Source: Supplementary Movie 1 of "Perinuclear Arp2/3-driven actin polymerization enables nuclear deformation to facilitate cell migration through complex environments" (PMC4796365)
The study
The authors film immature mouse bone-marrow-derived dendritic cells (BMDCs) migrating spontaneously in microfabricated PDMS channels containing narrow constrictions of defined size, and ask how the cells and their nuclei deal with tight spaces.

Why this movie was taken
It is part of the basic description, comparing constrictions of different cross-section. No drug or gene depletion is mentioned for it. Phase contrast (grey) shows cells and channel walls; Hoechst (green) marks DNA, so the nucleus. Constrictions are 20 µm long, with cross-sections 5 x 4.6, 1.5 x 3 and 1 x 2.2 µm; the channels are about 7 µm wide. The file opens with a title card; clips for the different sizes are joined together, each followed by a zoom on one cell. In the final zoom (labelled 1 x 2.2 µm) the overlay is above and Hoechst alone, in grey, below; scale bar 30 µm. The clock is hours:minutes and belongs to each clip, so it may restart. The methods give one image every 2 min for such recordings.

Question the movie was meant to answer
How do the cell and its nucleus behave on meeting a constriction, and does this depend on its size?

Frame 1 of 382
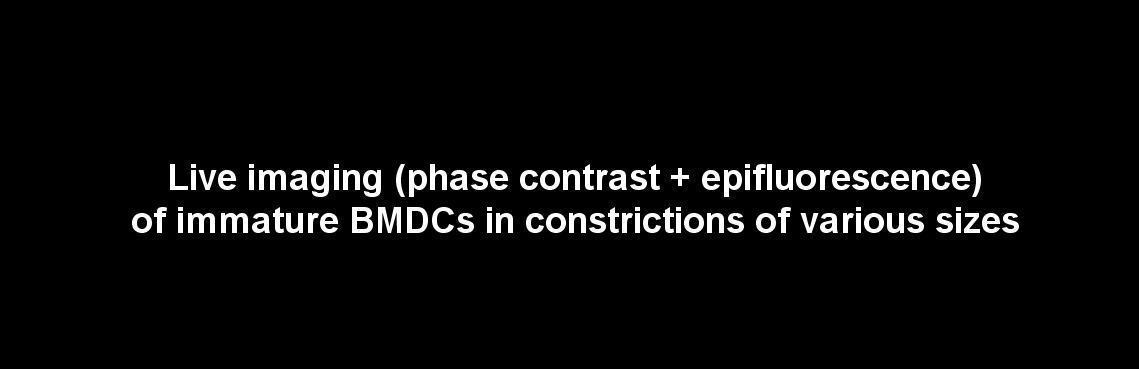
Immature dendritic cells patrol peripheral tissues, sampling antigen as they squeeze through gaps in matrix and between other cells. In confinement they migrate in an amoeboid way, with little need for specific adhesion: the actin cytoskeleton drives the cell body forward while it pushes against the surrounding walls. Myosin II contractility helps in many confined cells, but immature dendritic cells are reported to pass constrictions without it, relying instead on Arp2/3-nucleated actin (PMC6474329). Cytoplasm and membrane can remodel to enter very small openings, but the nucleus is the largest and stiffest organelle, its chromatin enclosed by an envelope backed by the lamin network. In other migrating cells, pore size relative to the nucleus often decides whether the cell passes, stalls or turns back. Lamin A/C, which stiffens the nucleus, varies widely among immune cells: neutrophils have little, whereas dendritic cells are reported to express high levels (PMC7504305), so a soft nucleus cannot be assumed.

The experiment sets this limit directly. Cells moving spontaneously along roughly 7 µm channels will meet 20 µm long constrictions, from 5 x 4.6 µm, which should ask for modest deformation, down to 1 x 2.2 µm, which must squeeze the nucleus severely. Hoechst will report where the DNA is and how the nucleus changes shape, while phase contrast follows the cell body.

No cell is visible yet: this frame is only the title card, announcing immature BMDCs in constrictions of various sizes, so it says nothing about their starting state.

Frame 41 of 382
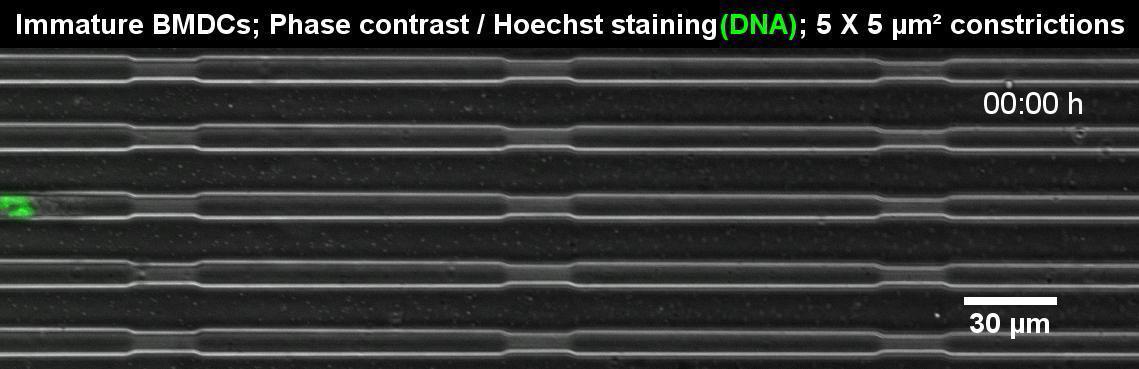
A single dendritic cell has reached the field at the start of the widest-constriction clip (00:00), its nucleus still well short of the first narrowing. Textured cytoplasm lies between the nucleus and that constriction, so the cell body extends ahead of the nucleus on this side. If the cell is heading inward, the nucleus sits toward the rear, as is common in confined dendritic cells, but one time point cannot give a direction.

The nucleus spans nearly the whole 7 µm channel, so confinement may already be shaping it; a 5 µm passage would ask for only modest further narrowing, with DNA redistributed along the channel. Its Hoechst signal is patchy, probably because mouse chromatin gathers AT-rich satellite DNA into dense chromocentres, although lobing could add to this.

The three constrictions in series, about 120 µm apart, should test the same nucleus repeatedly. No passage has been seen yet.

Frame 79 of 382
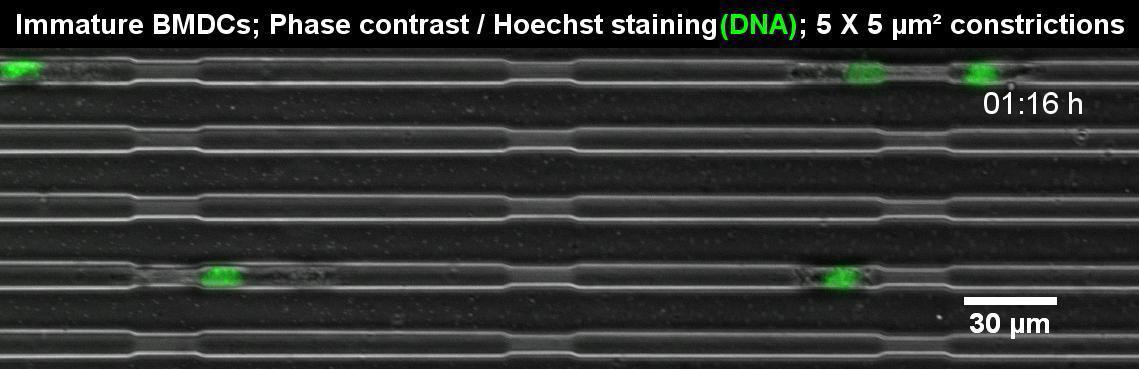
The widest constriction barely hinders these dendritic cells. The first cell did move inward, its textured cytoplasm leading and its nucleus near the rear, and it cleared all three constrictions in under an hour, averaging about 7 µm/min but varying between roughly 4 and 12 from step to step, with no stall. Its nucleus lengthened slightly in each opening, from about 14–15 to 17 µm, and shortened again outside. That reversible change suggests the lamina and chromatin yield to a 5 µm passage at little cost. A fourth-channel cell likewise crossed two constrictions, its nucleus moving at about 12 µm/min through the first, and a follower crossed that one too.

Direction is not fixed. In the top channel a brightly stained cell entered from the far end, crossed two constrictions and stopped at 00:46, as a dimmer oncoming cell reached it. For about six minutes the dim nucleus sat inside the first constriction, probably blocked by its partner and not by the opening. The bright cell then reversed and both travelled together; the bright nucleus is now past the third constriction. It probably repolarised after contact. In the bottom channel a nucleus reached the first mouth at 00:12 and the cell then withdrew, leaving by 00:24 with no partner visible, perhaps a spontaneous reversal, though refusal of the constriction cannot be excluded.

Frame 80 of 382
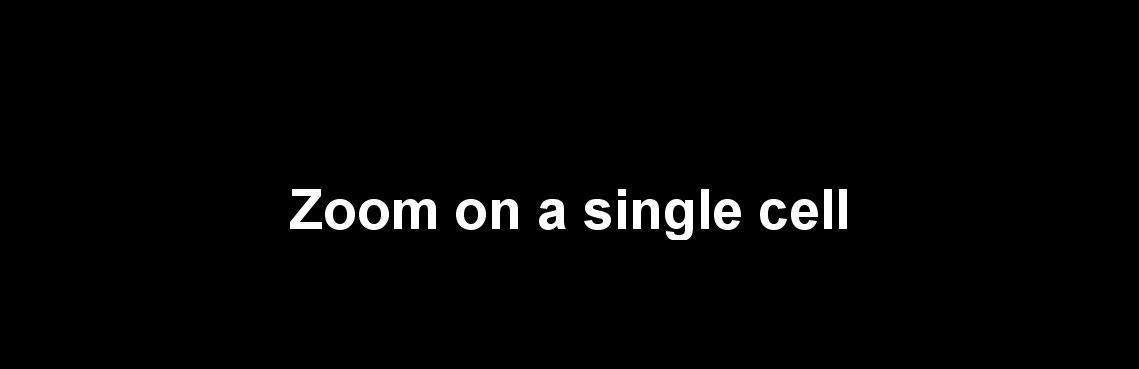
No cell behaviour can be read here: the widest-constriction clip has ended and this title card introduces a close view of one cell, so the dendritic cells' disappearance is an edit and not a response. The conclusion so far stands: a 5 µm opening lets the nucleus through with little deformation.

The close view can test what the wide field only suggested, namely whether the nucleus narrows as it enters and recovers on leaving, and whether it slows at the entrance. If the nucleus is already squeezed by the 7 µm channel, its shape should change only slightly and the cytoplasm ahead should keep advancing. A pause with the nucleus held at the mouth would instead mean that even this size takes extra cytoskeletal force. The authors chose this cell, so it can show how passage happens but not how often cells turn back.

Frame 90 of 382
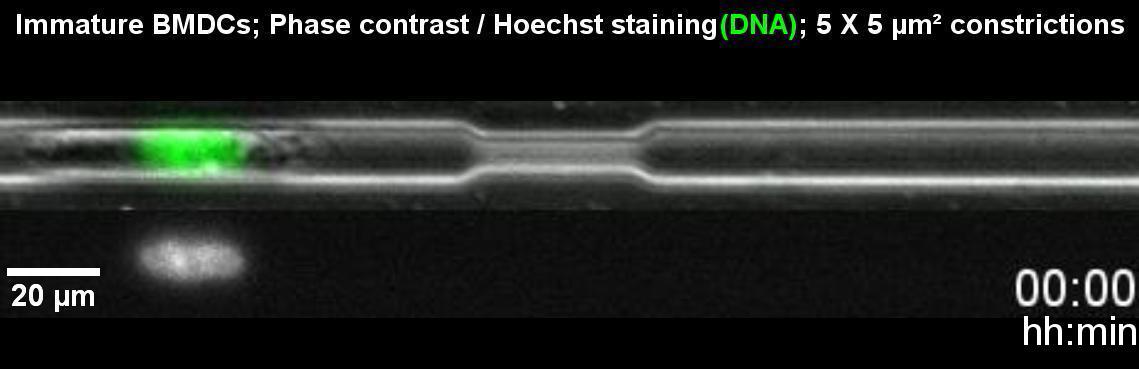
This dendritic cell's nucleus is already moulded by the 7 µm channel before it meets any constriction. It forms a blunt ellipse, roughly 13 µm long, nearly filling the lumen, close to the resting nuclear length seen in the wide-field clip (I scaled this to the 20 µm constriction, because the drawn bar would make both channel and constriction about twice their stated size). The 5 µm opening therefore demands only a small further reduction in width.

Textured cytoplasm lies on both sides of the nucleus, and its visible edge toward the constriction stops well short of the mouth, so nothing yet suggests that the cell has probed the opening. The nucleus sits more centrally than in the first cell, and polarity cannot be read from one time point. The dark, rounded texture next to it is probably vesicles, perhaps macropinosomes, which immature dendritic cells use to sample antigen. Patchy Hoechst again fits chromocentres. This is the pre-entry reference shape; no passage has occurred.

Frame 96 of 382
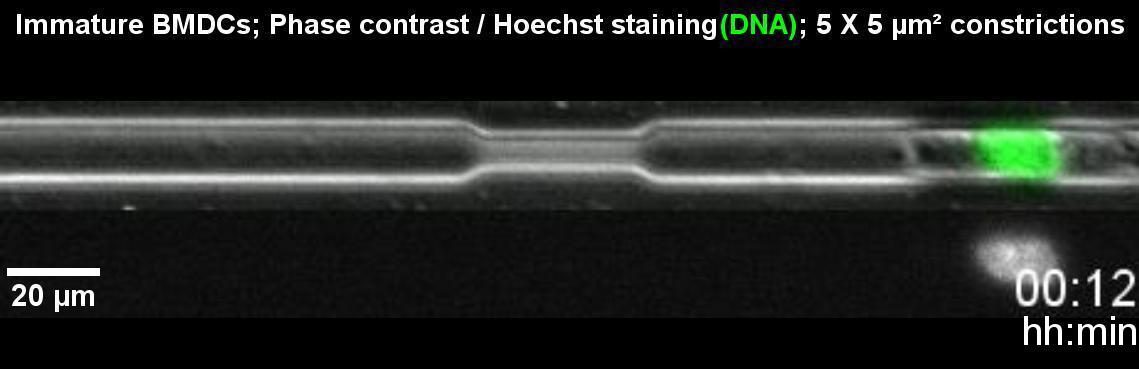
The dendritic cell carried its nucleus through the 5 µm opening without a measurable stall, reshaping it in minutes. Its cytoplasm reached the mouth at 00:02 and extended out the far side by 00:04, while the nucleus had only a tapered nose inside and a wider body still behind. By 00:06 the nucleus was a narrow rod about 16–17 µm long, and by 00:08, just outside, it was back to about 10 µm. Such fast recovery points to a largely elastic nucleus, though Hoechst cannot separate lamina from chromatin mechanics.

Nuclear speed averaged about 8 µm/min, dipping to roughly 7 during entry and reaching 9–10 on approach and exit. That is at most a small cost, and two-minute sampling could hide a brief pause. No cytoskeleton is labelled here, so what moves the nucleus is not shown; leading actin polymerisation is probable, given that immature dendritic cells are reported to pass constrictions without contractility (PMC6474329).

The earlier 13 µm was not a fixed resting length: the nucleus had already shortened to about 11 µm before entry.

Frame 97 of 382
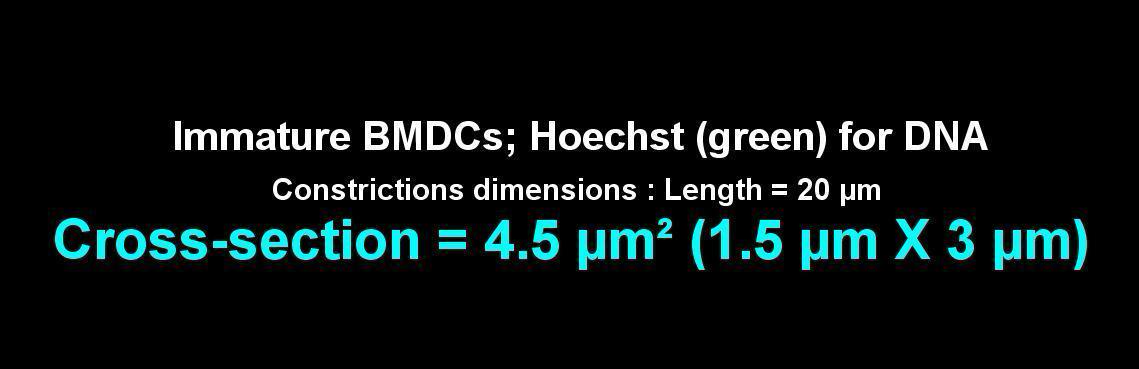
The dendritic cells' behaviour is not recorded here: the close view of the 5 µm opening has ended and this card introduces the 1.5 x 3 µm constriction, so the cell's disappearance is an edit.

The new opening changes the problem for the nucleus. Its area, 4.5 µm², is about one fifth of the previous 23 µm². If the earlier nucleus was roughly as tall as the 4.6 µm opening, its volume was probably near 200 µm³, whereas a 20 µm passage of this size holds only 90 µm³. Unless it loses volume, such a nucleus could not fit inside all at once and should bulge at both ends, like a dumbbell, during passage.

Cytoplasm should still enter readily, so a cell front beyond the opening with the nucleus held at the mouth would show the nucleus to be limiting. Smooth transit would instead imply a very compliant nucleus or extra force on it, for example from actin assembled around it.

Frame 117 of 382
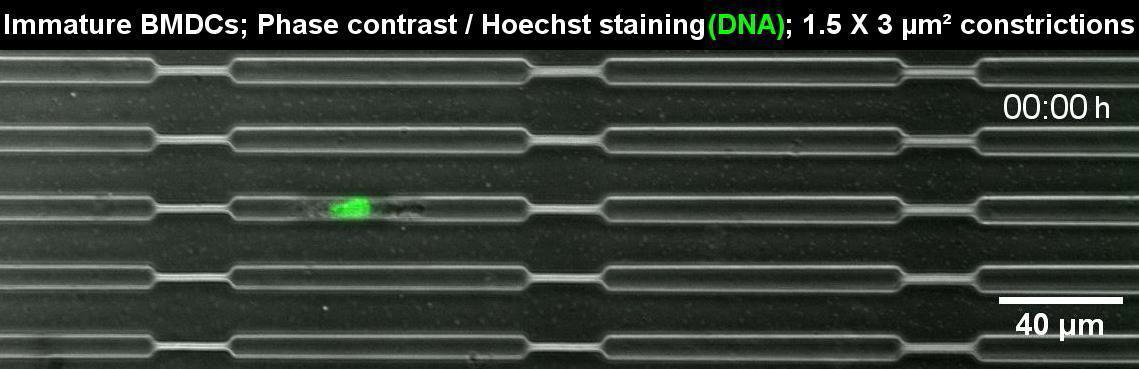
This dendritic cell has probably already carried its nucleus through a 1.5 x 3 µm opening before filming began. At the new clip's 00:00 it lies wholly between the first and second constrictions, and if channels open only at their ends, it must have crossed at least one to get there. That passage was not recorded, so its duration and difficulty are unknown.

Its nucleus, about 13 µm long and nearly as wide as the channel, shows no persistent thread or dumbbell shape, as expected if the lamina and chromatin had recovered after earlier squeezing. Hoechst cannot exclude smaller lasting changes or a repaired envelope.

Dark, vesicle-like cytoplasm spans roughly 40 µm and reaches slightly farther toward the second constriction, but neither end touches a mouth. The nucleus is therefore shaped only by the channel, and direction remains open. The predicted bulging at both ends during passage is still untested.

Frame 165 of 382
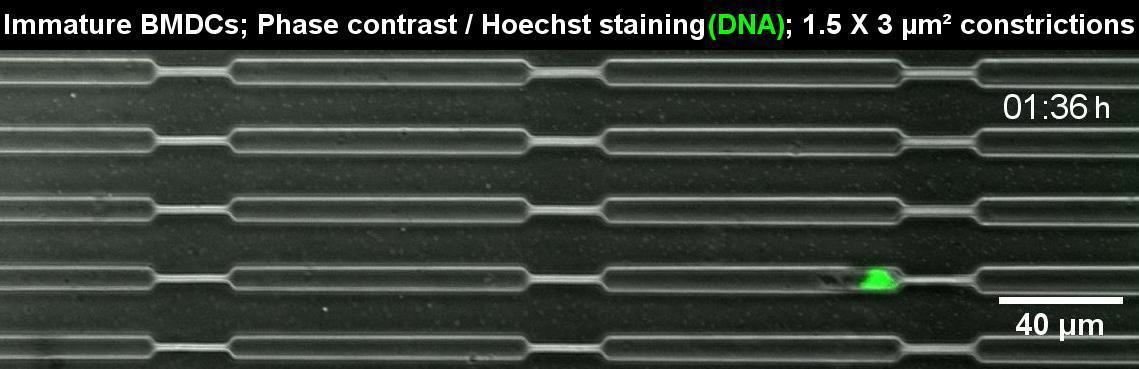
The 1.5 x 3 µm opening makes the nucleus change shape drastically, yet these dendritic cells still pass, usually within 4–8 minutes. The middle-channel cell shows that the deformation can also be undone. It first backed into the first constriction; its cytoplasm emerged beyond, and by 00:18–00:22 its DNA spanned the whole passage, about 30 µm, with a small bulge outside and a larger one behind. It then pulled the nucleus back out by 00:28, reversed, and crossed the second constriction (00:44–00:52), where the predicted dumbbell is plain at 00:48, and the third (about 01:08–01:16). A nucleus that has reached the far side is therefore not committed, and cell polarity as well as nuclear resistance probably decides the outcome. Between openings it was compact again, about 13–15 µm, although Hoechst would not reveal envelope rupture.

Two other cells did not hesitate at the entrances. The top-channel cell took its nucleus through all three constrictions between 00:46 and 01:06. The fourth-channel cell entered the first and left the second within about 16–18 minutes, roughly 9 µm/min, lingered just past that exit for some 8 minutes, and now stands blunt at the third mouth. Lamina and chromatin thus tolerate repeated stretching; actin probably supplies the force, which nothing here labels.

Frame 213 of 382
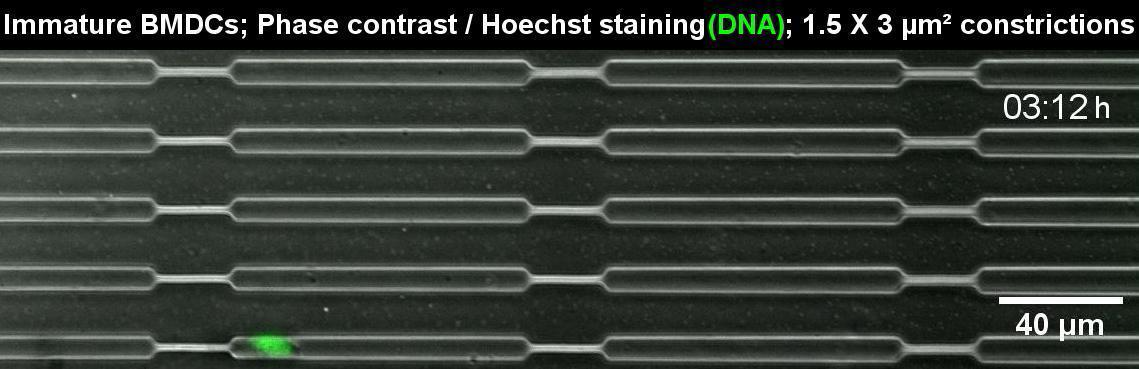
The 1.5 x 3 µm opening does not give a uniform outcome: one cell turns away and another squeezes through slowly. The fourth-channel nucleus threads the third constriction within about 6 minutes (01:38–01:44) and leaves the field by 01:52. In the middle channel, a new cell with an irregular, lobed nucleus brings its cytoplasm up to the first mouth at 01:54–01:58, then retreats and has left by 02:08. Its nucleus was never inside, so it may have refused the opening or simply repolarised, as cells did with wider ones.

The bottom-channel cell arrives at about 6–7 µm/min with a compact nucleus. By 02:44 cytoplasm is already beyond the exit and DNA has begun to enter, but a thread then lengthens gradually until it bulges at both ends at 02:56, about 29 µm, and the last DNA leaves the exit only around 03:04. That 20-minute crossing contrasts with 4–8 minutes in other cells. The approach was brisk and no reversal occurs, so nuclear resistance is the likely cause of the delay. Yet the re-rounded nucleus, about 13–14 µm, then creeps at under 1 µm/min until 03:12 although it is free, so resistance in the opening is not the only thing slowing this cell.

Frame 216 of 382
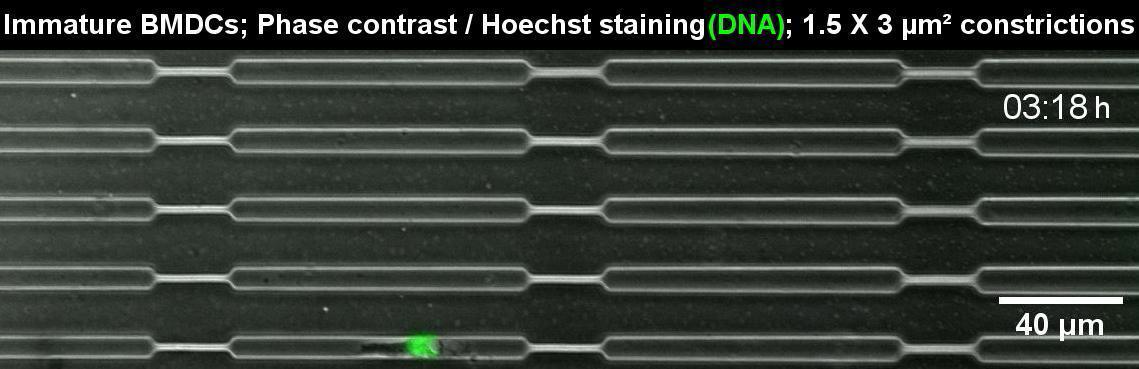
Well after clearing the 1.5 x 3 µm opening, this dendritic cell speeds up: its nucleus advances about 4, then 8, then 12 µm/min over successive two-minute steps, covering nearly 50 µm by 03:18. It was therefore capable of fast movement, and the slow crossing and the pause after it were temporary states.

In fibrosarcoma cells, speed peaks have been tied to recoil of the deformed nucleus on leaving a pore (PMC6627020). Here the DNA had been out and rounded for some 8 minutes before the burst, so recoil alone is unlikely to drive it. The rear fits the timing better: trailing cytoplasm still reaches back close to the exit at 03:14, stretches about 25 µm behind the nucleus at 03:16 and shortens to about 15 µm by 03:18, just as the nucleus moves fastest. Release and retraction of the rear would remove a tether and could push the nucleus forward; myosin II may contribute, but the cell may equally have repolarised and pulled its rear along.

The nucleus shortens from about 14 to 12 µm, matching its pre-entry length. Its gross shape has thus recovered, as expected for a largely elastic nucleus, though Hoechst cannot rule out envelope damage.

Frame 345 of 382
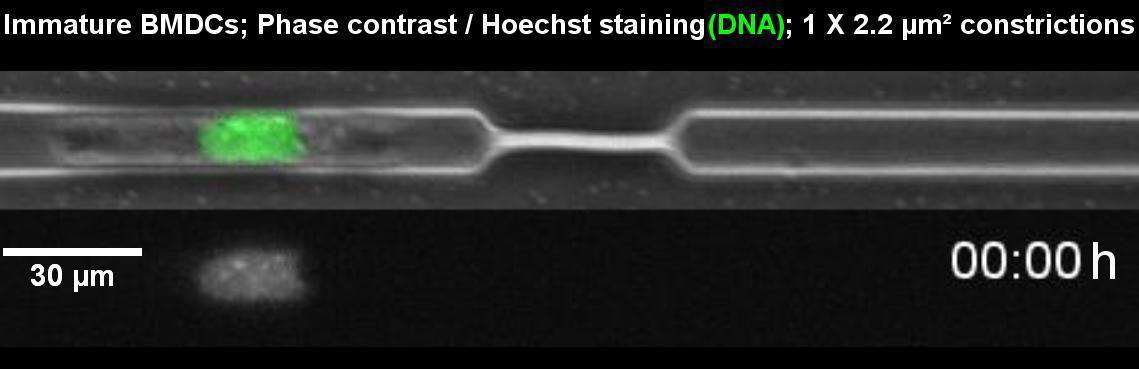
The 1 x 2.2 µm opening stops nuclei that 1.5 x 3 µm only delays. In the close view of 1.5 x 3 µm, cytoplasm emerged beyond the exit just as DNA began to enter (00:08); the nucleus then fed through as a thread, about 24 µm long at 00:18, and was compact outside by 00:22, some 14 minutes in all.

At 1 x 2.2 µm, three cells reached the first mouth during nearly two and a half hours and none carried its nucleus through, although each pushed cytoplasm out of the far end. The nucleus, not the cell front, is therefore limiting. The first sent in only a short DNA tongue around 00:32–00:38 and backed off after about an hour. It advanced again within minutes of a second cell coming up behind it (about 01:30), then left. Another held its nucleus at the mouth for about 45 minutes and withdrew; the third was still there at 02:26, roughly 90 minutes after arriving. A fourth cell turned back some 55 µm short, so not every reversal is caused by the opening.

The new close view starts with a different approach, the nucleus about 12 µm long and 20 µm from the mouth, shaped by the channel alone. The passage holds only 44 µm³, about a fifth of my rough 200 µm³ nucleus. Passage would need strong bulging at both ends or lost volume, and probably actin assembled around the nucleus, which Hoechst cannot show.

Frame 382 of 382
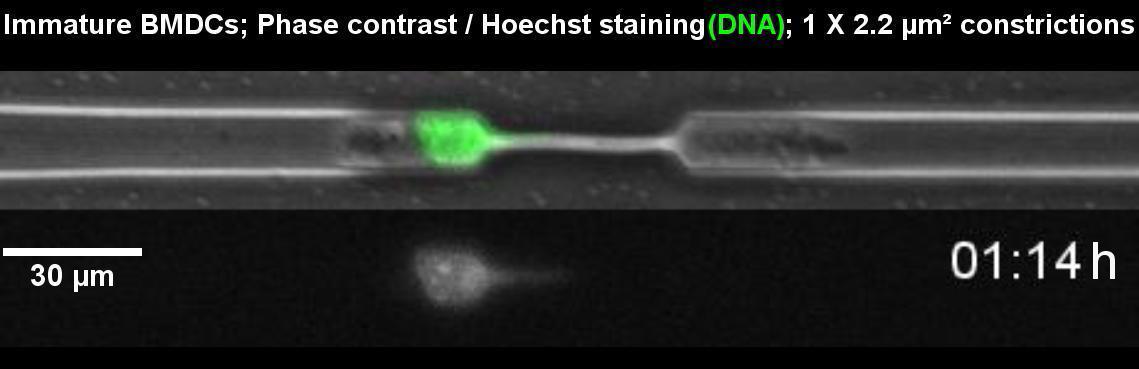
At 1 x 2.2 µm, the nucleus is again the limiting part of this dendritic cell. The nucleus reaches the mouth blunt by 00:12; two minutes later cytoplasm is already emerging beyond the exit and a thin Hoechst-labelled tongue has entered. The tongue grows no longer than about 8–11 µm, and roughly nine-tenths of the DNA signal is still outside the entrance at 01:14, so the bulge predicted at the far end never forms.

The stall is active. By 00:48–00:50 the tongue has largely withdrawn and the nucleus is about 12 µm long again, while the leading cytoplasm is shorter, about 13 µm past the exit instead of 18, and the trailing part longer. By 01:02 the tongue is back, the front reaches about 20 µm past the exit and the rear is compact. Nuclear entry thus moves together with the cell's forward effort, and the nucleus recoils, as an elastic body would, when that weakens. Which comes first cannot be resolved at two-minute sampling. Actin is the probable motor, since immature dendritic cells are reported to need Arp2/3 and not contractility here (PMC6474329). The tongue could be a drawn-out nuclear tip or herniated chromatin; Hoechst cannot say which.

The clip ends with passage unresolved, so this cell shows severe delay but not final failure.

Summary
Dendritic cells move by actin-driven amoeboid migration, and their cytoplasm enters small gaps more easily than the stiffer nucleus. Clocks restart between clips. Through 5 x 4.6 µm, one cell cleared three constrictions in under an hour at about 7 µm/min; in the close view, cytoplasm reached the mouth at 00:02, and the nucleus became a 16–17 µm rod at 00:06 and was compact again by 00:08. At 1.5 x 3 µm, nuclei stretched to about 30 µm, bulging at both ends, and usually crossed in 4–8 minutes; one took 14 and another about 20. One cell spanned a constriction (00:18–00:22), pulled its nucleus back out, reversed and crossed two others; a different cell turned away at the mouth. At 1 x 2.2 µm, three cells in the wide field held their nuclei at or near the mouth for about 45 to 90 minutes with cytoplasm beyond the exit, and none crossed; two withdrew. In the close view, cytoplasm crossed and a thin DNA tongue entered at 00:14, the tongue withdrew by 00:50 and returned by 01:02, and at 01:14 most DNA was still outside. The nucleus behaves as a deformable, largely elastic body whose passage depends on opening size and probably on cell force and polarity.

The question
The movie answers it well qualitatively. Cytoplasm leads, the nucleus deforms to fit and recovers after exit, and the cost rises as the opening narrows: little at 5 µm (frames 79, 90–96), extreme but reversible stretching with passage at 1.5 µm (frames 117–240), and no nuclear passage at 1 µm (frames 261–382). That the nucleus is limiting is clearest at 1 µm, where cytoplasm crosses and most DNA does not. How often cells pass is not measured: few were followed, close-view cells were chosen, and cells also reversed at wider openings or before reaching one. Two of the cells stalled at 1 µm, including the close-view cell, had not resolved when their clips ended.

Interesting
First, nuclear entry is reversible. At 1 µm the stalled nucleus extended, withdrew and re-extended its tongue as cytoplasm shifted between front and rear, and at 1.5 µm a nucleus that already spanned the opening was pulled back out. Cell force and polarity may therefore set nuclear entry, with elastic recoil when they change. I am moderately confident. Imaging F-actin with Hoechst and inhibiting Arp2/3 or myosin II would show what drives it; other work reports that immature dendritic cells need Arp2/3 and not contractility (PMC6474329). Lamin and nuclear-localised GFP would distinguish an intact nuclear tip from herniated chromatin and reveal rupture.

Second, after a slow crossing of 1.5 x 3 µm, one nucleus crept for some 8 minutes and then accelerated from about 4 to 12 µm/min as the rear shortened. The nucleus had already rounded, so release of the rear or repolarisation is likelier than nuclear recoil. The timing is clear, the cause uncertain; faster imaging and acute myosin II inhibition after exit would test it.

Third, neighbours may redirect cells. In a 5 µm channel a bright cell stopped on meeting an oncoming one, reversed and travelled with it; at 1 µm a cell that had backed off advanced again within minutes of a follower coming up behind it. Contact may repolarise dendritic cells. My confidence is low with two cases; count reversals with and without encounters.

